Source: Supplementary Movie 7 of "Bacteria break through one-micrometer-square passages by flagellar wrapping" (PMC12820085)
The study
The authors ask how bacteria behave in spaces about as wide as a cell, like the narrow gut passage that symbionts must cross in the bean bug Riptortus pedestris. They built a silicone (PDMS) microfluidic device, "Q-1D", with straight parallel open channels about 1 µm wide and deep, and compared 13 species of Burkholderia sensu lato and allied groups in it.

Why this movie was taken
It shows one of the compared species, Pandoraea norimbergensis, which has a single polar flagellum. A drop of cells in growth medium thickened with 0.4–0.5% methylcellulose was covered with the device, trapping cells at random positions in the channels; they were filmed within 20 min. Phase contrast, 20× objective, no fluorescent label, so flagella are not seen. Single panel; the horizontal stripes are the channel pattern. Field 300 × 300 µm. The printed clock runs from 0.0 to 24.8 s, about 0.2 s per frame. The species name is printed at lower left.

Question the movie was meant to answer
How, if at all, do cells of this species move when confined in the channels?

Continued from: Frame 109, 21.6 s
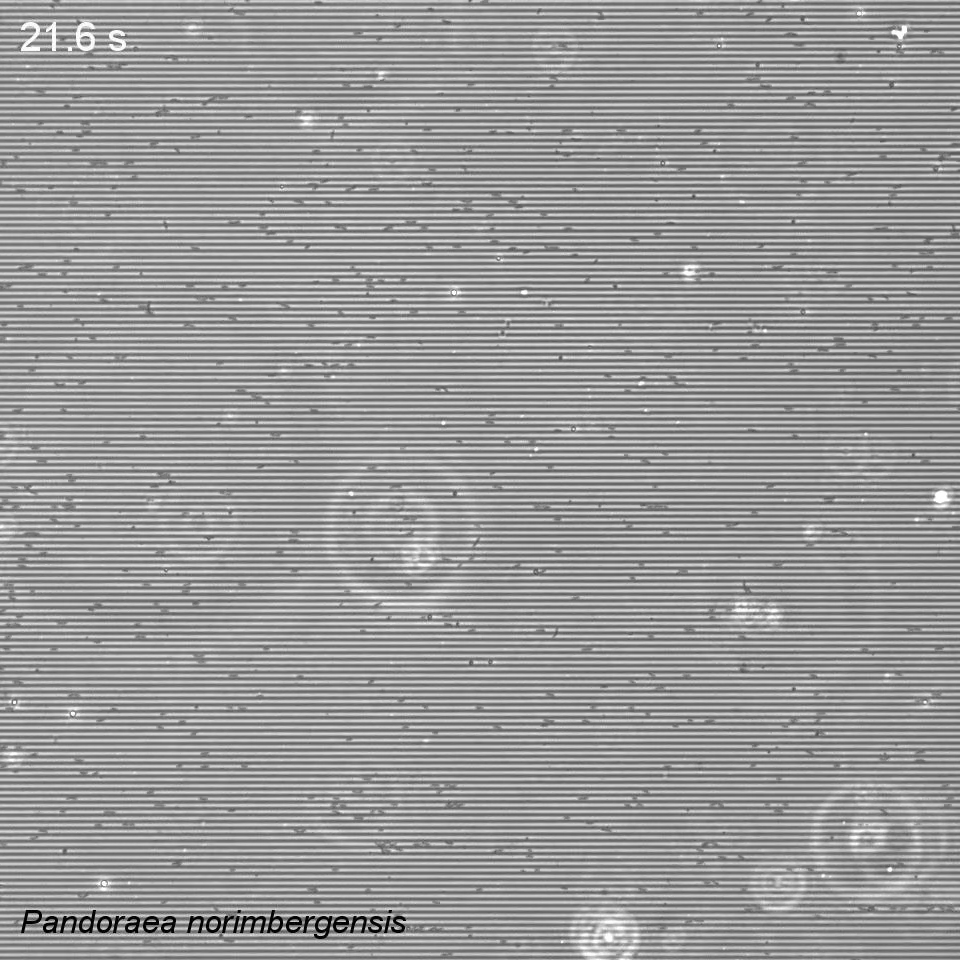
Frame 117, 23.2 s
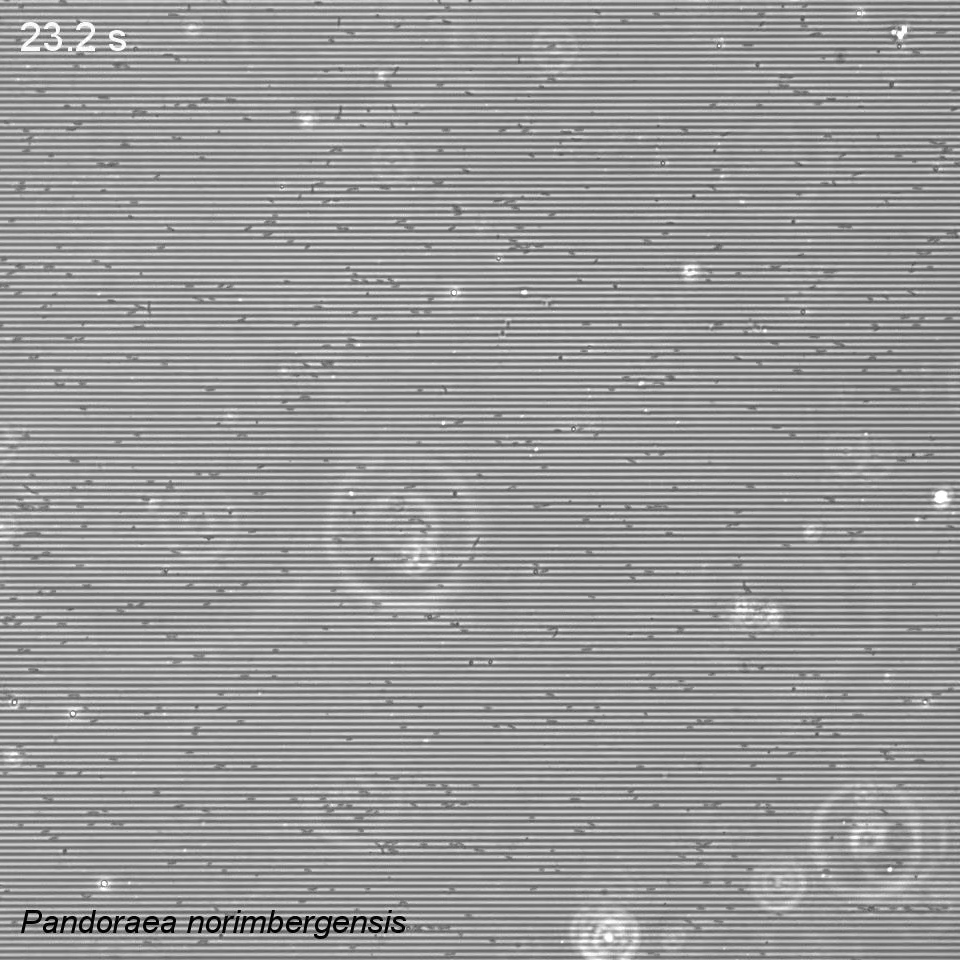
*P. norimbergensis* cells keep running in both directions, and turns are easy to see: one swimmer in the lower half covers about 13 µm, reverses at about 22.4 s and returns about 10 µm. Its long runs on both sides of the turn show that reversal reorients travel effectively in a space where the body cannot swing round.

The recently tipped rod in the left half begins to free itself. It stays upright until about 22.6 s, slants at 22.8 s and lies obliquely at 23.0–23.2 s, having shifted slightly along the stripes. It was therefore crosswise for almost four seconds, in keeping with a temporary hold.

The longer-held rod lower down overlaps an aligned cell in a cross-like outline at 21.8 s. By 23.0–23.2 s it stands upright with two neighbours meeting beside it, so the changing outline there mainly records swimmers coming and going. A file in the left half tightens as its cells meet again.

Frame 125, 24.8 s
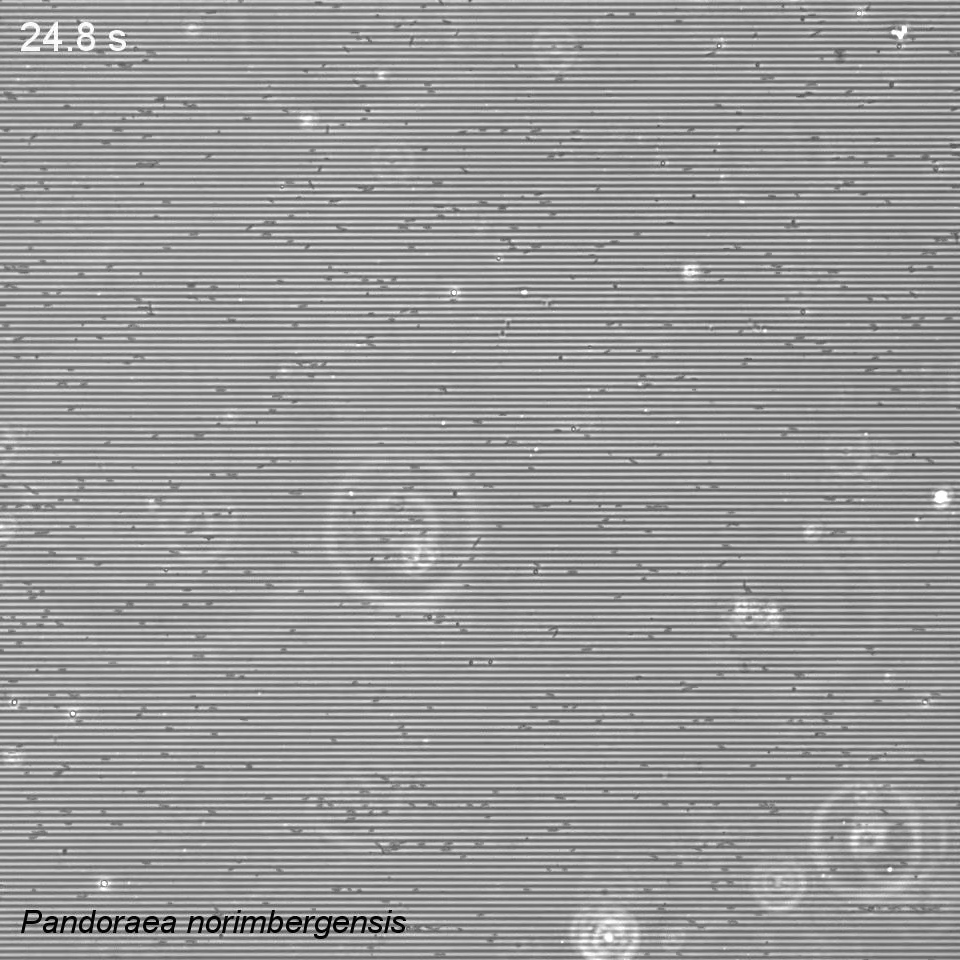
*P. norimbergensis* is still swimming and reversing when the movie ends. The rod that tipped out of its channel in the left half completes its escape: it slides obliquely over the ridges from 23.4 s, drops into a channel about two stripes from its original one and moves along it by 24.2–24.4 s. One cell is thus traced from channel to crosswise hold and back to a different channel.

The longer-held rod lower down meets an aligned cell again, making a T-like outline around 24.0 s, and remains at its site. The slanted pair at the lower file also persists with swimmers near it, so firm arrest and active swimming coexist to the end.

Over the whole movie, most cells shuttle along the channels at a few micrometres per second and reverse every few seconds without turning round. The single polar flagellum is the likely drive, but whether it pushes, pulls or wraps in the channel cannot be seen.

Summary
*Pandoraea norimbergensis*, a rod with one polar flagellum, keeps swimming in channels about as wide as the cell, mostly back and forth along one line. In the first 2.8 s about three quarters of the cells that could be followed moved more than 2 µm and about a fifth hardly moved. Swimmers typically travelled at about 5 µm/s, the fastest above 15 µm/s, in both directions alike, which excludes bulk flow. They turned back about once every 3 s, commonly after runs of 4–13 µm, with the body staying in line.

Arrest was often temporary. One aligned rod held its site for about 13 s and then swam off at about 17 s; other cells joined and left a knot in the upper left. Files formed where reversing swimmers met slow or held cells, yet swimmers could pass each other in one channel, as at 16.4 and 19.4 s.

Confinement leaked. Some cells tipped crosswise and moved over the ridges: one crossed about 14 µm in the first 3 s, and another left its channel at 18.6 s and entered a different one by 24.2 s.

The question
The movie answers most of the question. Confined cells of this species do move, chiefly by running and reversing along the channel, from 0.0 to 24.8 s. The rod does not turn round, so the thrust must change sign. A switch of the polar motor is the likely cause.

The flagellum's action inside the channel remains unknown, because it is invisible here. In this study's Movie S9, a labelled *P. norimbergensis* cell outside the channels folds its filament onto its body by about 0.06 s, drifts with the flagellated pole leading, then unfolds it at about 0.95 s and swims off with the filament trailing. Wrapping is therefore available to the species, but this movie does not show it in use. Tracked in the same way, swimmers of *Caballeronia insecticola* (Movie S3) and *Salmonella enterica* (Movie S5) moved at a median of about 3–4 µm/s and turned about half as often. These are single movies, and without a matched unconfined recording the effect of confinement on speed is not measured.

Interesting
1. Frequent reversal makes *P. norimbergensis* explore rather than advance: long paths yield modest net travel. I am confident of the reversals, which continue in open stretches of channel, and unsure whether the motor's direction or wrapping sets each run. Labelled flagella filmed in the channel, and mutants locked in one rotation direction, would test this. Persistent one-way travel might serve a symbiont better in a long passage.

2. Arrest persists beside active swimming and can end abruptly, so some held cells keep working motors. Weak adhesion, motor pausing and wedging could each explain it; I am confident of the releases but unsure of the cause. Non-stick coatings and motor mutants would separate these.

3. Crosswise cells cross ridges and even reverse while doing so, as one did in the upper right between about 3.6 and 9.8 s. Not every cell is strictly confined, so tracks from such places could bias speed or run length. I am confident of the crossings; a gap under the device is my inference. Imaging of cell depth and tightly bonded devices would test it.

